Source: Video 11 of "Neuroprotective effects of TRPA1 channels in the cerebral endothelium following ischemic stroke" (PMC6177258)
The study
The authors image calcium in the endothelium of arteries isolated from mouse brain, measure artery diameter, and induce strokes in mice, to test what the calcium-permeable channel TRPA1 does when oxygen is low.

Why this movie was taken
It is the low-oxygen recording of a pair; Video 10 shows the same field in normal oxygen (21% O2). A cerebral artery from a Tek:Gcamp6f mouse was cut open and pinned flat, endothelium facing up. Only endothelial cells express the calcium sensor GCaMP6f (grayscale, brighter when calcium rises). The artery is superfused at 37°C with saline equilibrated with 5% O2 (bath pO2 about 13 mmHg). CPA blocks calcium release from internal stores and EGTA-AM limits calcium spread, so that local calcium entry can be seen. Single panel, widefield epifluorescence, 60x objective, recorded at 30-55 frames per second. The printed clock runs from 00:00 to 00:29, apparently seconds. No scale bar; the full recorded field is about 138 µm wide, but the movie may be cropped or rescaled. Low oxygen appears to be present throughout; no switch is marked.

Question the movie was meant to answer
Do local calcium signals occur in the endothelial cells in low oxygen, and if so where, how often, and at how many sites?

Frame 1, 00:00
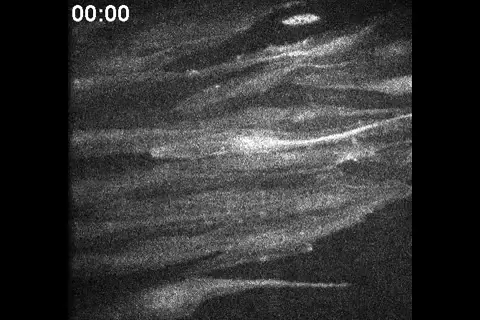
This is the inner lining of a brain artery, a single sheet of thin endothelial cells that in life faces the blood and tells the underlying muscle when to relax. The cells are long, tapered and nearly parallel, the alignment endothelium adopts along the direction of flow. In other work on cerebral arteries, calcium entering through endothelial TRPA1 opens calcium-activated potassium channels, and the resulting hyperpolarization spreads to the muscle and dilates the vessel. Low oxygen probably engages TRPA1 indirectly, through reactive oxygen species and the lipid peroxidation products they generate. With CPA preventing store refilling and release, and EGTA limiting spread, a brief, confined GCaMP6f flash should mark calcium crossing the plasma membrane, although emptied stores could also open store-operated channels.

At the start, most cells hold a low, diffuse GCaMP6f signal, consistent with resting calcium. One central cell is brighter through its body and along its thin tapering end, and a small, compact oval cell near the upper edge is also bright. Either could have raised calcium, more sensor, or greater thickness; the oval one may be a rounded or damaged cell. Small bright patches lie in several other cells, but a single frame cannot separate calcium entry from fixed structure. Low oxygen is already present, so this is not a normoxic baseline.

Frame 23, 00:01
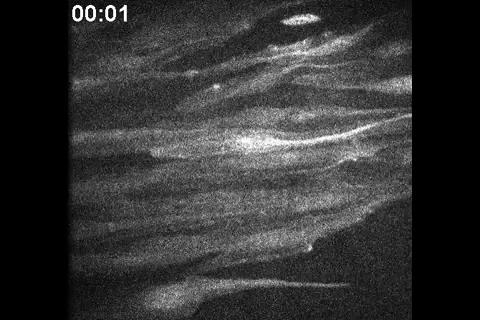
Endothelial calcium is now rising at several single sites within the first half second. In a slender cell above the bright central one, a spot a few micrometres across that was already faintly lit climbs to roughly twice its later resting level and stays bright to 00:01, while the cytoplasm around it barely changes. With release blocked by CPA and spread limited by EGTA, this probably marks calcium entering through one channel or a small cluster. TRPA1 is a candidate, but TRPV4 or store-operated channels could give the same signal. Spots on the thin left end of the cell below the oval one, and on the upper cell's edge left of the oval, peak at almost the same time and are already falling by 00:01, as brief openings should.

Other sites are switching off: a spot along the free edge of a lower cell fades, and the patch beside the dark gap right of the central cell dims, while the notched corner of that lower cell brightens. Sites therefore turn on and off independently. The central and oval cells stay steadily bright, so their brightness is not a brief local event.

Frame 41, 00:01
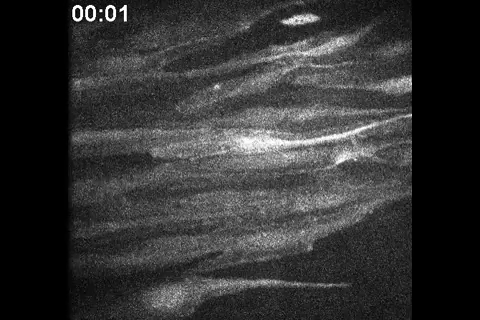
The endothelium reuses its calcium sites. The patch beside the dark gap, right of the central cell, had dimmed earlier and now brightens again, rising within a fraction of a second and staying raised, with some fluctuation, to the end of the interval. It fills the cell margin and spreads faintly into the adjoining cytoplasm, so several neighbouring channels are probably contributing, or calcium is escaping the EGTA buffer a little. Its return at the same place suggests a fixed membrane cluster that opens repeatedly.

Elsewhere calcium entry is winding down. The bright beads along the margin of the cell below the oval one fade, as do a spot on that cell's thin left end and one at the notched edge of a lower cell. The slender cell's spot persists but weakens. Opposite changes in different cells argue against a focus shift or bleaching and for local gating, with no wave passing between cells. Which channel opens remains unresolved without a blocker.

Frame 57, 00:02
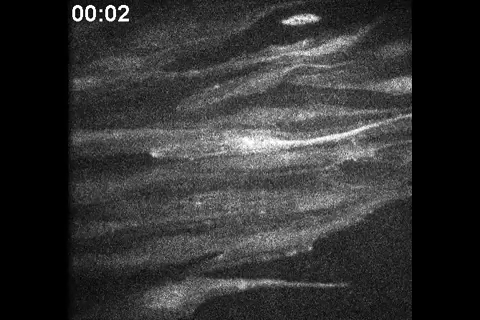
Calcium entry moves to other sites in the endothelium while its overall level hardly changes. The cluster beside the dark gap shuts down over a few tenths of a second, leaving only the diffuse glow of its cell, and the slender cell's spot also weakens to a faint dot. So the patch's raised state was a burst that ended, perhaps because its channels closed together or were inactivated by the calcium they admitted.

Meanwhile the lower cell recruits new points along its free edge, one near the notch and one toward its left end, while the notched corner itself holds a moderate glow left from its earlier brightening. Neighbouring groups of channels on one margin are probably opening in turn. The blunt left tip of the cell beside the central one brightens late in the interval. Dots also flash in a broad cell mid-sheet and on the lowest cell's tail, too recent to call sustained events. Several active sites lie at cell margins or tips, where channels may cluster, though thin overlapping edges could also make signals easier to see there.

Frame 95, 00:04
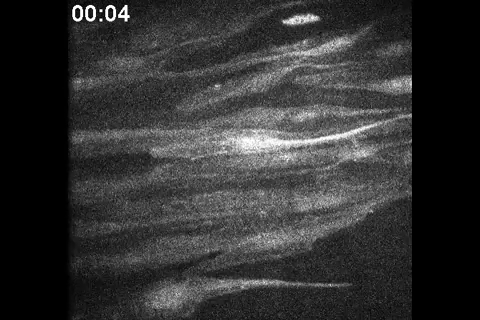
Single endothelial sites complete their cycles of calcium entry while the cells around them stay near their resting level. The blunt left tip of the cell beside the central one, just beginning to brighten before, swells into a compact, bright spot within about a third of a second, then dims over roughly the next second and a half to a faint glow. The rest of that cell hardly responds, so EGTA is probably capturing the calcium close to its entry point. The slow fading suggests that channels closed one after another, with buffering and extrusion then clearing the calcium, though GCaMP6f's own decay may prolong it.

Along the lower cell's free edge, the newly lit points go out within about a second, while the notched corner holds its signal longer and then also fades. The slender cell's spot weakens and then brightens again, strengthening the case for a fixed site that reopens. The dot on the lowest cell's tail peaks for only about half a second and returns just weakly. Each site keeps its own timing, with no sign of coordination between cells.

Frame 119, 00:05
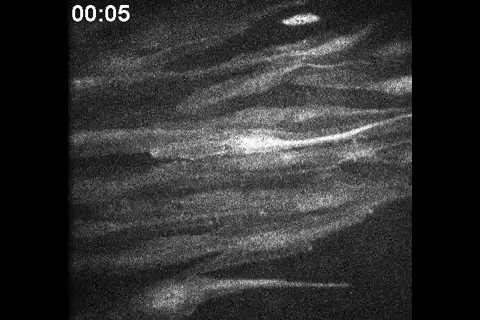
The endothelium is in a quieter stretch, with calcium entry stopping at one site and staying weak at most others. The slender cell's spot fades within a few tenths of a second and does not return, while its cytoplasm keeps the same low glow. Its channels have probably closed, and the fast loss fits a small, well-buffered pool of calcium; this is a pause at a site that has reopened before, so it need not be permanent.

The lower cell's notched edge briefly shows a compact dot again, then weakens, suggesting a shorter, smaller opening than its earlier sustained one. The dot farther along that margin remains faint and variable. The blunt left tip beside the central cell looks slightly brighter at the very end, too late to call a new event. The central and oval cells stay bright throughout, and no signal spreads between cells, so activity remains local and intermittent.

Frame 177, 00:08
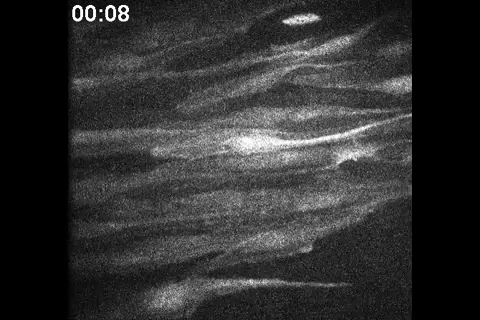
The endothelium leaves its quiet stretch as familiar sites resume calcium entry and other cells join in. The cluster beside the dark gap builds over about a second, then jumps to its brightest in the last fraction of a second, filling the margin and extending a short way along the cell's edge. In the lower cell, the notched edge regains a compact dot and widens into a bright patch, and on the lowest cell's tail a flickering spot starts to climb. These climbs suggest that more channels open in each cluster, or that openings outpace buffering and extrusion; calcium itself might promote further opening, as it can for TRPA1 in other cells [PMC8151290].

Brief openings occur too. The cell directly above the central one flashes at one small site near 00:06, and a spot in the dim area facing the left tip lasts under half a second around 00:08. The left tip has a second, weaker event that peaks near 00:06 and fades within about a second. Single sites in several cells therefore cycle while cell-wide calcium stays steady; their overlap in time could be chance, and the channel responsible is not shown.

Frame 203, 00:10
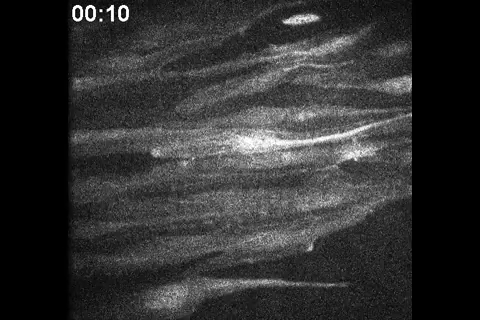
Calcium entry at the cluster beside the dark gap settles into a plateau in its middle, while its left end shuts down within about half a second. Channels at that end probably closed together as neighbours kept opening in overlapping turns, with entry roughly balanced by buffering and extrusion. The earlier burst ended completely within tenths of a second, so part of this site can also stay active for longer than a second.

The lowest cell's tail peaks near 00:09, a compact spot that had built up in flickers, then drops to its resting glow in about half a second. The lower cell's notched edge behaves differently: its broad patch weakens, then a compact spot brightens at the corner, so activity probably shifts to a smaller group of channels within that cluster.

The left tip beside the central cell starts a third event late in the interval, after about two quiet seconds. A small dot appears along the margin just to its right at about the same time, too late to judge. Cell bodies stay near their earlier levels, so entry remains local, and each site keeps its own timing.

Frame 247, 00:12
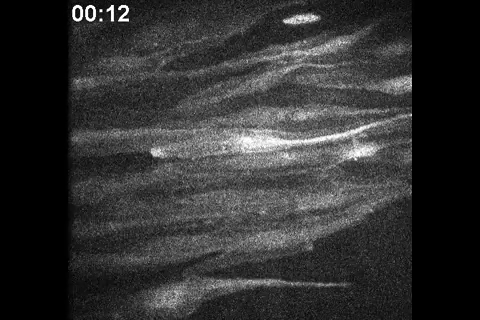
The endothelium keeps entry going at two sites while it ends at others. The left tip beside the central cell, which had only begun its third event, climbs in steps to a compact, intense spot and is still bright at 00:12, so this event already outlasts the roughly one-second decay of the earlier ones. The cell behind it barely changes, fitting continued channel opening balanced by EGTA capture and extrusion.

The cluster beside the dark gap remains on, but its left part dims while its right part stays bright and becomes more compact. Some channels in the cluster have probably closed while neighbours keep opening, as in the earlier narrowing at the notched edge.

That notched-edge corner now fades over about a second to a faint trace. The dots just right of the left tip also vanish within about a second, so they were at most a brief event. The left tip brightens as these nearby dots disappear, which again argues for local gating over a shared change in calcium or focus.

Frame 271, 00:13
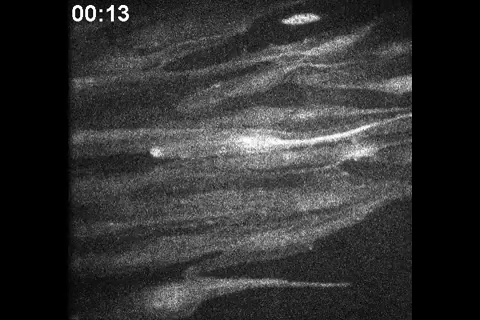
A site in the slender cell above the bright central cell, probably the one that paused earlier, fires briefly. A compact spot on its upper margin appears faintly, peaks within a few tenths of a second, then drops to a weak trace about as quickly, while the cytoplasm stays near rest. Such a short flash suggests that a few channels opened and closed together. The fall is close to GCaMP6f's own decay, so entry may have stopped sooner than the light suggests.

The left tip beside the central cell instead holds its third event throughout, as a tight, rounded spot. Continued reopening probably sustains it against buffering and extrusion. Weak dots flicker again along the margin to its right, hinting that those channels can reopen too.

The cluster beside the dark gap stays on but is dimmer by the end, and the notched corner shows only a tiny dot. Brief and sustained entry therefore coexist in one sheet, without spreading between cells.

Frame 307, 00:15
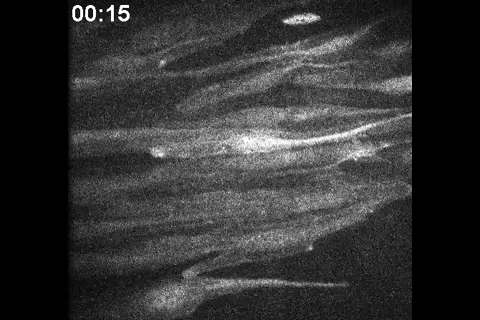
Calcium entry is spreading to more places in the sheet, although each site stays small. On the lower side of the dark gap, across from the cluster, a previously dark spot flashes twice within a second, each time for under half a second, and goes out; the repeat at one place suggests a few channels reopening together. In the upper-left cell, the tip beside the narrow dark cleft brightens to a compact dot, weakens over half a second, then returns by 00:15.

The left end of the notched lower cell, slightly brighter at first, jumps to about twice its early level in the last half second. That cell's notched corner also relights late, and a weak dot returns farther along the same margin. Several sites in one cell could share a local stimulus such as oxidized lipid, but the cell body stays near rest, so coincidence is equally possible.

The cluster beside the dark gap dips and remains active, with signal extending along the thin edge to the right, probably as different channels take turns. The left tip stays on at nearly the same level throughout.

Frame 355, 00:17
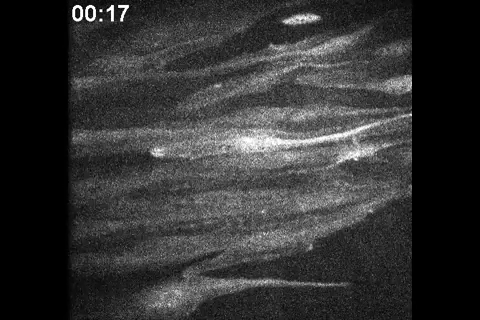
Calcium entry stops at one new site, persists at another and builds again at an old one. The spot at the upper-left cell's tip is gone within a few tenths of a second, a brief opening. The notched cell's left end behaves differently: it drops a little from its peak in the first half second, then holds a plateau well above its early level to 00:17, filling the tip. Repeated channel opening balanced by EGTA capture and extrusion would sustain this, in a thin tip where little entry is needed to raise calcium.

The cluster beside the dark gap first weakens, then recovers over about a second, brightening along the margin toward its left end, where signal had been lost. Channels there had probably closed temporarily, and others or the same ones are now reopening.

The left tip beside the central cell stays bright and compact throughout, nearly eight seconds into its third event. The notched corner flickers off and returns.

At the very end, spots appear on the slender cell's upper margin and on the edge of the cell below the oval one, both near earlier activity, but it is too soon to call them sustained. Cell bodies stay near their resting level.

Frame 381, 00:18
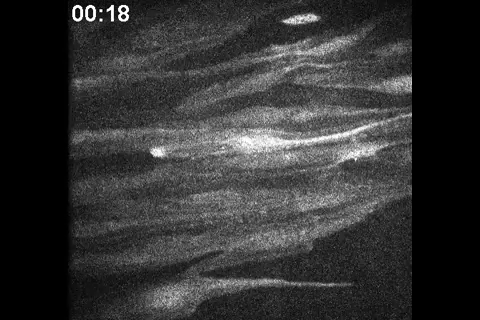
The endothelium opens its strongest brief site in a cell that had shown only a faint dot about 15 seconds earlier. At the left end of a broad cell midway between the central cell and the notched one, a compact, intense spot appears within about a third of a second. It then dims by half in about 0.4 seconds while widening across that end of the cell, and only a faint glow remains by 00:18. A sharp onset followed by widening fits a short burst of entry, with calcium spreading a few micrometres before EGTA and extrusion removed it, although neighbouring channels opening in turn could look the same.

The slender cell's spot, the lower left end of the gap cluster and the margin below the oval cell also peak within about half a second of it. They lie in separate cells with no signal crossing between them, so this could be chance or a shared stimulus. The slender spot is gone within about a second, and the notched cell's left end falls most of the way back, ending about three and a half seconds of raised calcium. The left tip instead becomes brighter, about nine seconds into its event, so its channels are still admitting calcium.

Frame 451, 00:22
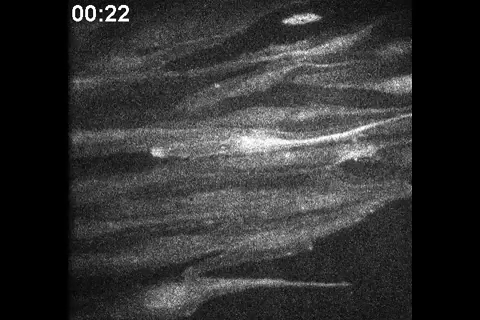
The longest calcium event in this sheet returns from a peak to its plateau. The left tip beside the central cell, at its brightest at 00:18, dims over about a second and a half to the level it held earlier, then stays there to 00:22, more than twelve seconds after its third event began. GCaMP6f alone should decay within a second, so channels must keep reopening, probably fewer at a time than at the peak.

The cluster beside the dark gap keeps admitting calcium; its thin right edge flares near 00:20, then fades while the main patch remains, again suggesting uneven activity among its channels.

Near 00:20 the right end of the lower cells, where they converge at the border of the field, brightens and stays raised with fluctuations, a new sustained site. The notched cell's left end reopens for about a second.

Other sites open only briefly: beads flash on the margin of the cell below the oval one near 00:19, the notched corner at 00:20, and a point in the upper-left cell just before 00:21. The slender cell gives a small flash near 00:21, then another a few micrometres away at 00:22, so it has at least two entry points. Cell bodies stay near their earlier levels.

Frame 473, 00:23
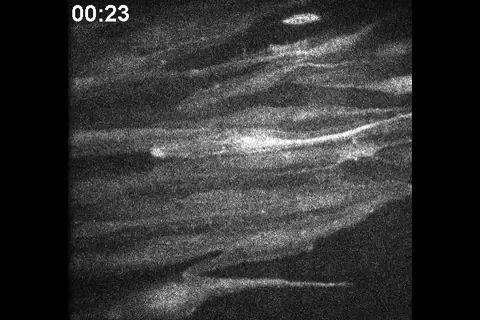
The upper part of the sheet becomes more active, mostly through very brief calcium entry. The slender cell's spot fades within about half a second, returns weakly near the end and weakens again, as expected of its reopening site. As it returns, a sharper spot flashes on the thin left end of the cell below the oval one, where entry was seen at the very start, and loses most of its brightness within a third of a second, suggesting a few channels opening and closing with EGTA clearing the calcium. This near-coincidence could be chance or a shared local stimulus; the cytoplasm between the sites shows no wave. The upper margin of the cell below the oval one also brightens late, where beads appeared before.

Meanwhile the cluster beside the dark gap weakens, its long plateau declining as fewer channels probably stay open. The left tip brightens for a fraction of a second and settles back, so its event is not running down. The notched cell's left end rises again toward its earlier plateau, showing that this tip, too, is a site of repeated, seconds-long entry.

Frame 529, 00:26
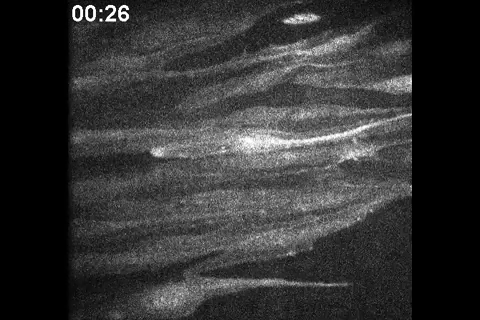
Two sites in the upper left of the sheet open almost together at 00:25: one within the upper-left cell, the other at the left tip of the narrow dark cleft. Both rise within about a tenth of a second and decay in roughly half a second, as expected of a few channels closing with EGTA clearing the calcium. They lie well over ten micrometres apart with no signal crossing between them, so a shared local stimulus or chance fits better than a wave.

Entry along the upper margin of the cell below the oval one dies down after 00:24 to the cell's usual glow, and the notched cell's left end also falls from its raised level around 00:24. At the cluster beside the dark gap, weak until then, a small spot flares on the lower margin near 00:25 and gives way to a dim signal along the margin, so its earlier weakening was a lull, not the end of activity.

The notched cell becomes active along its free edge: after a brief dot near the notch around 00:24, the same point and others light up late. The left tip stays lit, with its event continuing near the plateau, and the right border site stays raised. Cell bodies remain steady.

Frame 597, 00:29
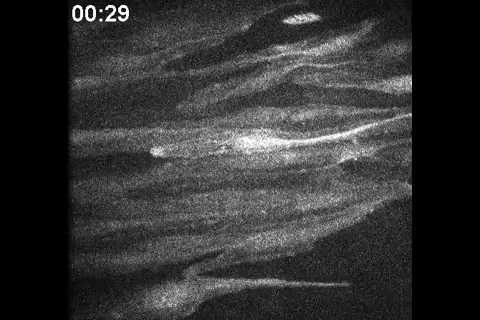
The endothelium opens a compact calcium site just before 00:28 in the cell below the central cell's bright body. A spot rises within about a third of a second, falls, brightens again weakly, and is near rest about a second after its peak. The surrounding cytoplasm barely changes, so a few channels probably opened briefly, some of them twice, while EGTA confined the calcium.

Known sites resume too. At the same moment the point in the upper-left cell flashes again, and beads return on the margin below the oval cell and then weaken. A dot on the notched cell's free edge flares near 00:28 and is nearly gone by 00:29, while that cell's left end relights from 00:28 and stays raised. The upper cell's edge left of the oval, active in the first second, brightens again. The cluster beside the dark gap fluctuates and ends concentrated at its lower left margin, while the left tip stays lit.

Across this recording, low-oxygen endothelium shows local, repeating calcium signals at many sites, often at margins and tips, without a visible wave between cells. Whether hypoxia increases them requires the normoxic pair; assigning them to TRPA1 requires a blocker or knockout.

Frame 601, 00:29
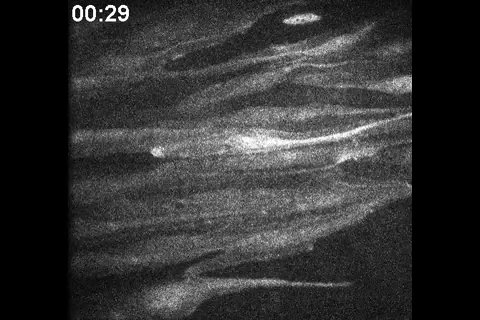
The endothelium changes little in this last fraction of a second, a span too short for GCaMP6f to report most channel closures. Its fast rise can be seen, though: the lower left margin of the cluster beside the dark gap brightens clearly, so channels there are probably still opening as the recording ends. The left tip beside the central cell is still lit, about twenty seconds after its third event began. Neither site's full duration can be measured.

A weak spot on the upper-left cell's margin, close to the tip where entry was seen near 00:15, has been raised since before 00:29 and becomes a little clearer, so it is a low, continuing signal and not a new opening. The cell bodies hold their earlier levels and no wave crosses the sheet, consistent with entry that remains local to the end.

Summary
Brain-artery endothelium can turn small local calcium entries into a signal that relaxes the underlying muscle; in other work, TRPA1 does this by engaging potassium channels [PMC8151290]. Here CPA blocks store release and EGTA limits spread, so GCaMP6f flashes probably mark entry through the plasma membrane. Low oxygen was present throughout.

Sites switched on and off from the first second, mostly on their own schedules. The left tip beside the central cell had two short events, near 00:03 and 00:06, then a third from about 00:10 that was still lit at 00:29. The notched cell's left end, dark at first, gave repeated raised periods of about one to four seconds from 00:14 on. The cluster beside the dark gap alternated between bursts, plateaus and lulls, with a long plateau from about 00:08. The slender cell and the notched corner fired repeatedly and mostly briefly. Short flashes included one in the cell above the central cell (00:06), one on the lowest cell's tail (00:09), two below the dark gap (00:13–00:14), one in the broad cell (00:17), a near-simultaneous pair in the upper left (00:25) and one below the central cell (just before 00:28). Cell bodies held nearly steady levels and no wave was seen, consistent with local gating opposed by buffering and extrusion.

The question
Yes: local calcium signals occur in low oxygen, and the movie shows this clearly. With a fixed brightness threshold I counted about 25 sites and 65 events in 30 seconds, in many cells; a stricter threshold left about 20 sites and 50 events. Typical events lasted around a second. Counts depend on the threshold, and neighbouring channels can merge into one site. The left tip shows it best: faint at 00:04, compact and bright at 00:13, still lit at 00:29.

In the paired normoxic movie, which shows the same cells at similar brightness, the same thresholds gave about 17 sites and 30 events, or 8 and 13 with the stricter one. Activity was therefore higher in this low-oxygen recording, but this is a single pair, and the movies alone do not show that TRPA1 carried the calcium. Reported work found that similar hypoxia raises TRPA1 signals in this endothelium [PMC8151290].

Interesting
1. The left tip's events changed from about a second to twenty. Its channels may have entered a more active mode, perhaps through oxidation or calcium-dependent potentiation. The lengthening is clear, but it is one site, the cause is a guess, and one site in the normoxic movie also stayed on for about twenty seconds, so long events are not specific to low oxygen. Longer recordings with antioxidants, TRPA1 blockers and altered external calcium would test it.

2. Active sites favour margins and tips: about three quarters lay on the sharpest third of edges in the sheet, more than randomly placed points would. Channels may cluster at junctions or muscle contacts, where TRPA1 is known to be enriched [PMC8151290], though thin overlapping edges could bias detection. I am fairly confident of the pattern, not the cause. Staining the same field for junctions, TRPA1 and internal elastic lamina holes would test it.

3. Activity shifts within the gap cluster: its left end shut down near 00:09 while the middle stayed bright, recovered by 00:17, and brightened again in the last frames. It may contain several separately gated channel groups. I am fairly sure of the shifts, less so of the cause, since calcium spread could contribute. TIRF imaging with stronger buffering could separate them.

